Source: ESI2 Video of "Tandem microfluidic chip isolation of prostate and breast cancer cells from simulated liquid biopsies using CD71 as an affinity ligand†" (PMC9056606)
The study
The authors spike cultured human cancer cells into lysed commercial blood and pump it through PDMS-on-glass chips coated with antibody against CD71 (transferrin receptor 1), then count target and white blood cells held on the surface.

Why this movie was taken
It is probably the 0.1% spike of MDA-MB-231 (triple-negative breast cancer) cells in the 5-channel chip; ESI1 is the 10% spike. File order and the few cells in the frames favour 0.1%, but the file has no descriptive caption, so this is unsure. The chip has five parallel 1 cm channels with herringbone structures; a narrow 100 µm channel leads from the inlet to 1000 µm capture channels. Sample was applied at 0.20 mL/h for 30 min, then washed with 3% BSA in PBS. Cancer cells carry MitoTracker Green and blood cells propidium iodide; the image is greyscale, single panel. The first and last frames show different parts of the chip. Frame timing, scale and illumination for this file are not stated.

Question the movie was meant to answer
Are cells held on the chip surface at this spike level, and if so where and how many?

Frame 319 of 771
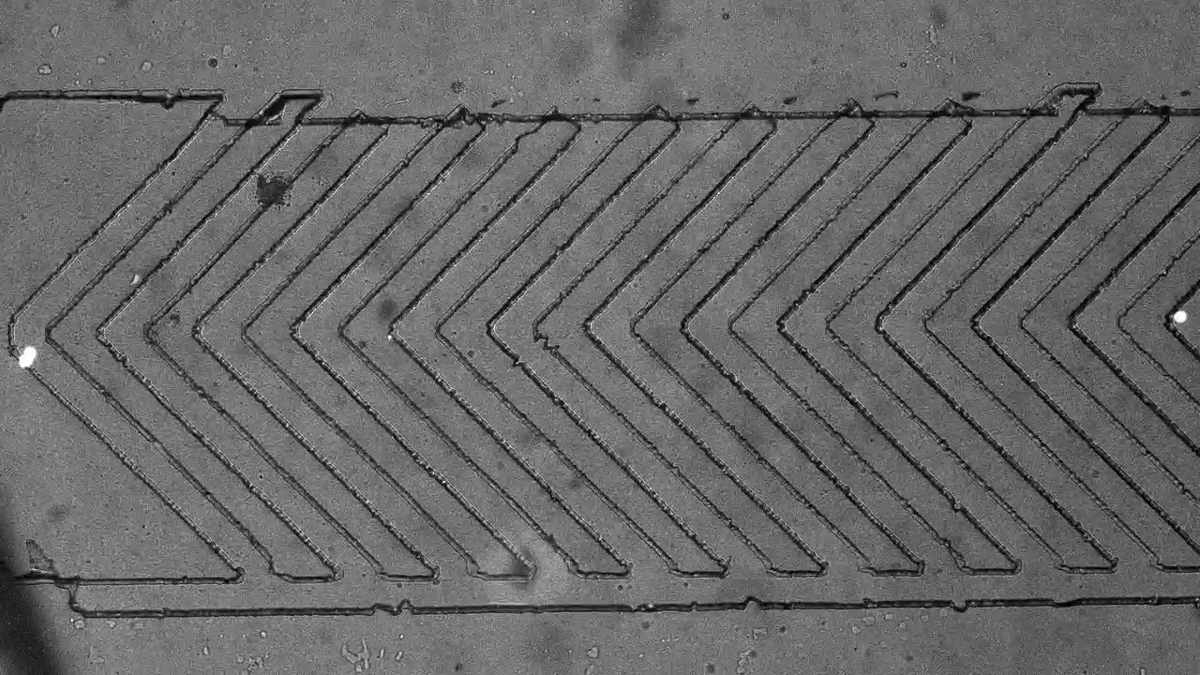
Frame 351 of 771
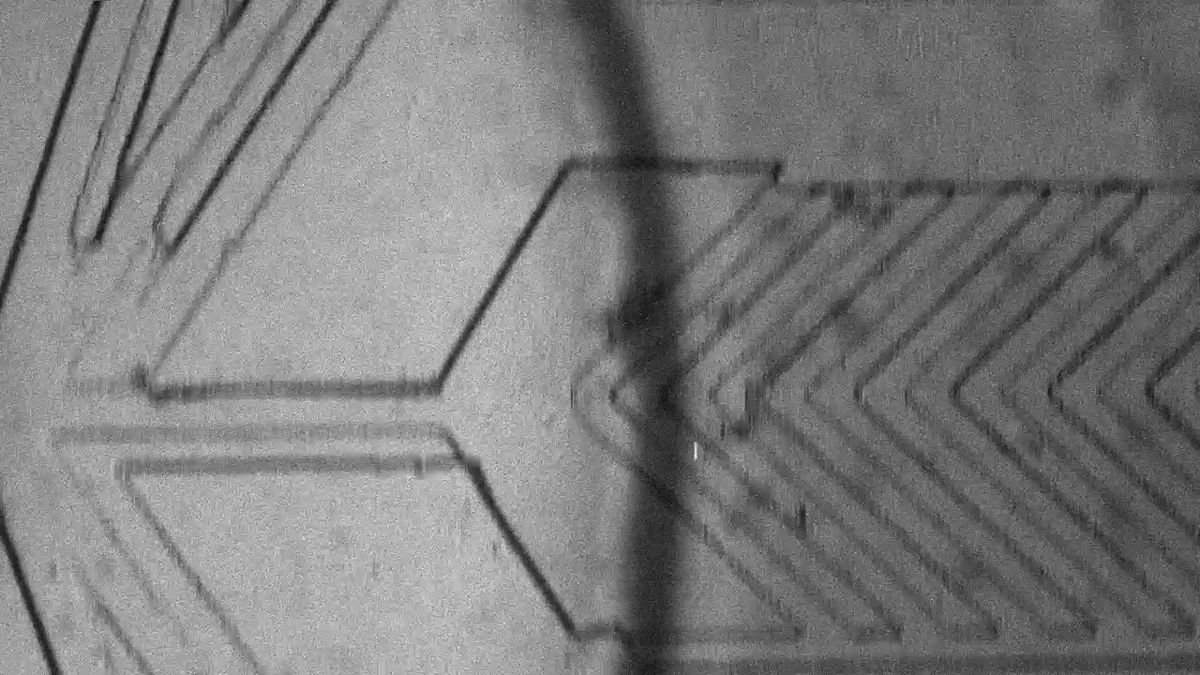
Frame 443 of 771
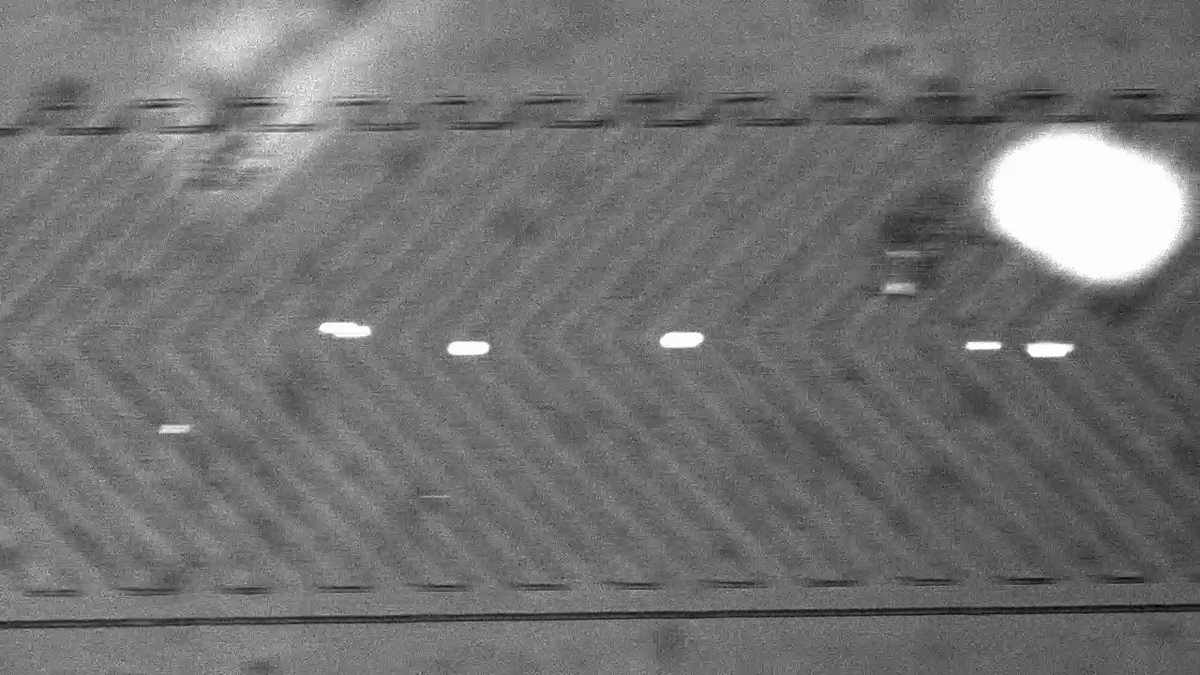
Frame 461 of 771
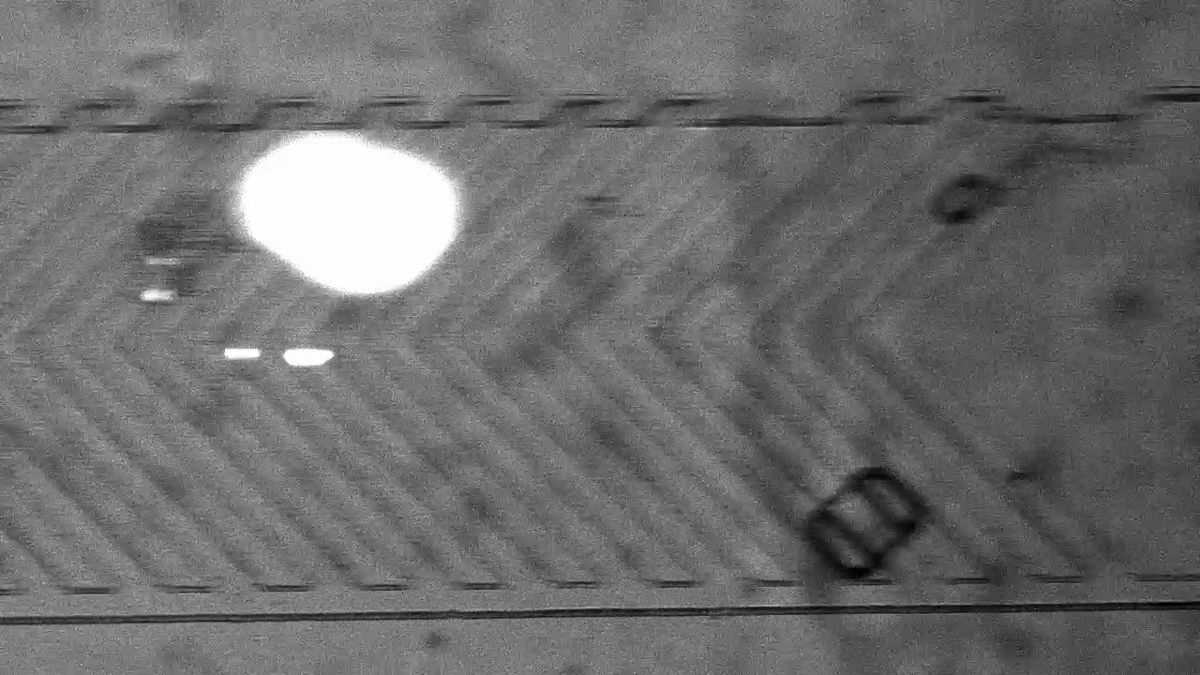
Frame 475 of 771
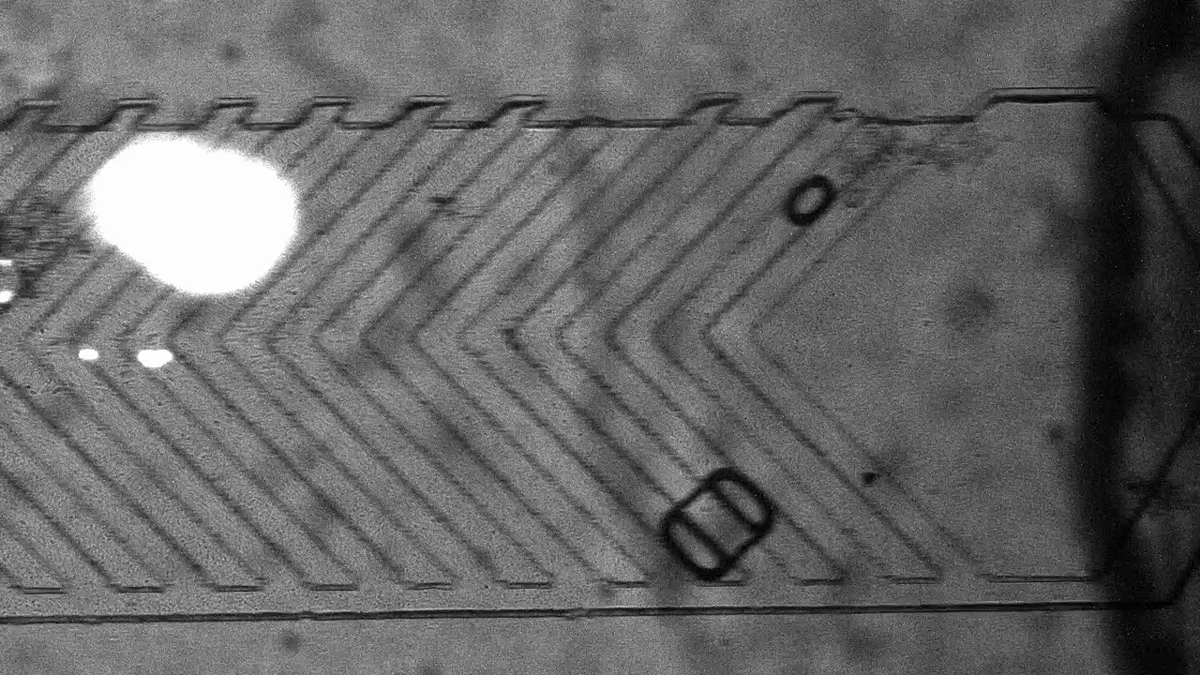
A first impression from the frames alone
Held bodies follow the off-centre line of chevron tips rather than the channel's geometric centre. Seen: the ridges are misaligned with the channels. They overrun one side wall and stop short of the other, so the tips lie roughly 60-80 µm from mid-width, scaled from the 1000 µm channel. Most large bright bodies in frames 309, 375, 397 and 463-485 lie nearer this displaced line than the true midline. The pair at the first ridge tip, where ridges have hardly acted, sits closer to the geometric centre. Inference: the misalignment is an accidental control. It favours secondary flow or retention set by the ridges over simple entry in the central stream, which the notes left open. Sites are therefore set largely by hydrodynamics, and CD71 may only decide whether a delivered cell stays.

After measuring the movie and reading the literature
Caught cells follow ridge points, not mid-channel
In one cell-catching chip whose V-shaped ridges were printed about 70 µm off-centre, 32 of 40 counted cancer-cell bodies held in two channels lie within 40 µm of the line of V points and only 5 within 40 µm of the channel's middle; what holds them there was not tested.

The chip's V-shaped ridges are shifted sideways, so their points run 65-73 µm from mid-channel. The first reader noticed held cells following the points. That is right for this chip: 32 of 40 stationary bodies lie within 40 µm of the tip line and 5 within 40 µm of the midline; 36 of 40 are nearer the tip, median offset 6 µm (-11 to 13). Merging neighbours gives 22 of 24. An automatic recount exposed two omitted bodies; adding them gives 37 of 42, and the fourth channel adds 2 of 2. Small specks are scattered, not on the line. The first-ridge pair is nearer the midline, but one blob is no control.

The authors' other movies support this only in part. In SI3 the ridges are offset about 96 µm the other way. Far from the inlet, moving white cells form two bands whose pooled centre is 1.5 µm from the tip line (-12 to 15). Against that, only 543 of 1141 detections are nearer the tip, the raw medians match neither line, and the larger band almost coincides with the midline. In SI1, three of seven stretches are nearer the tip, one is midway and three are nearer the midline. SI4, with flow reversed, sends cells to the sides but does not choose an axis. So none of the three repeats the result cleanly.

The likeliest cause is flow made by the ridges, carrying settled cells toward upstream-pointing apices. It fits the flow reversal, the narrowing downstream in SI3 and one washed cell drifting toward the line. It is inferred: tracking the drift failed, and there are no beads, isotype antibody, depth data or deliberately shifted ridges. The 'accidental control' is imperfect, because the middle channel's feed is misaligned too; the side-fed channel (16 of 17) is the better evidence. Snagging on debris or slow flow at the apices could contribute: stuck bodies crowd the tips where SI3 white cells are sparse (32 of 37 against 99 of 517), though cells, chips and flow state differ. Whether CD71 only keeps what flow delivers remains untested.

The paper already reports central focusing, its reversal and a herringbone cause; Fig. 4 plots only purity and number. PMC8392838 shows focusing and a double peak over aligned herringbones. What is left is a modest refinement from one chip: sparse captured cells line up with the ridge points rather than the channel axis. Chip makers may care; otherwise it is a new instance of known focusing.

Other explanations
1) Entry in a central stream, 15%: in the middle channel the two layers' feeds overlap (dark edges near rows 342, 382, 415) and one incoming cell travels almost at tip height (frame 355), so that channel is not a clean 'accidental control'. The larger SI3 peak almost on the midline also fits a central stream. Against: the side-fed second channel gives 16/17 nearer the tip; SI3 is broad near the inlet; entry alone does not explain SI4.
2) Mechanical snagging or slow-flow retention at apices, 30% as a contributor (not exclusive): several bodies sit in debris at tips; the paper says antibody-free capture arises at channel aberrations. Stuck bodies crowd within 40 µm of tips (32 of 37 core) while moving SI3 white cells there are 99 of 517, but chip, cell type and flow state differ. Does not explain moving-cell patterns.
3) Measurement artefact, about 3%: tilt corrected; automatic recount agrees in direction (46 of 53 large detections with repeats).
4) The groove layer as a whole rather than the tips sets the axis: not separable, because tips, groove ends and entry pad shift together.

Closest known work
PMC8392838 (opened, long passages) is nearest: grooves push 15 µm beads and C2C12 cells to mid-channel, with strong two-peak distributions for closed herringbones attributed to central upward flow. Same: focusing and double peak. Differs: grooves on the floor, aligned so that apex and centre coincide, no capture. Left as new: positions of held cells measured against an apex line about 70 µm off the channel axis, in one chip. PMC7813873 (opened, keyword passage only): V-groove focusing; cites Hsu et al. herringbone focusing. PMC5096722 (opened, passages): forward versus reverse herringbone flow, mixing only. PMC9873379 (opened, passages): simulation and beads; gravity favours contact with channel and groove bottoms. PMC9056606 (opened): source. Seven searches gave no paper on misaligned herringbones and capture position; they cover titles and abstracts of open papers only.

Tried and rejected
Frame-to-frame tracking in s003 and s004: links unreliable, zero crossing +11 µm with interval -255 to 251; unused. Raw medians in s003: reject both axes. First automatic tip search on s003/s004: failed in several frames, low r; ridge ends, wall and tip together used instead, r still only 0.13-0.38. SI4 as a tip-versus-midline test: ambiguous. First-ridge pair as a pre-ridge control: one blob. Hand curation: checked by automatic recount, which exposed two omitted bodies.

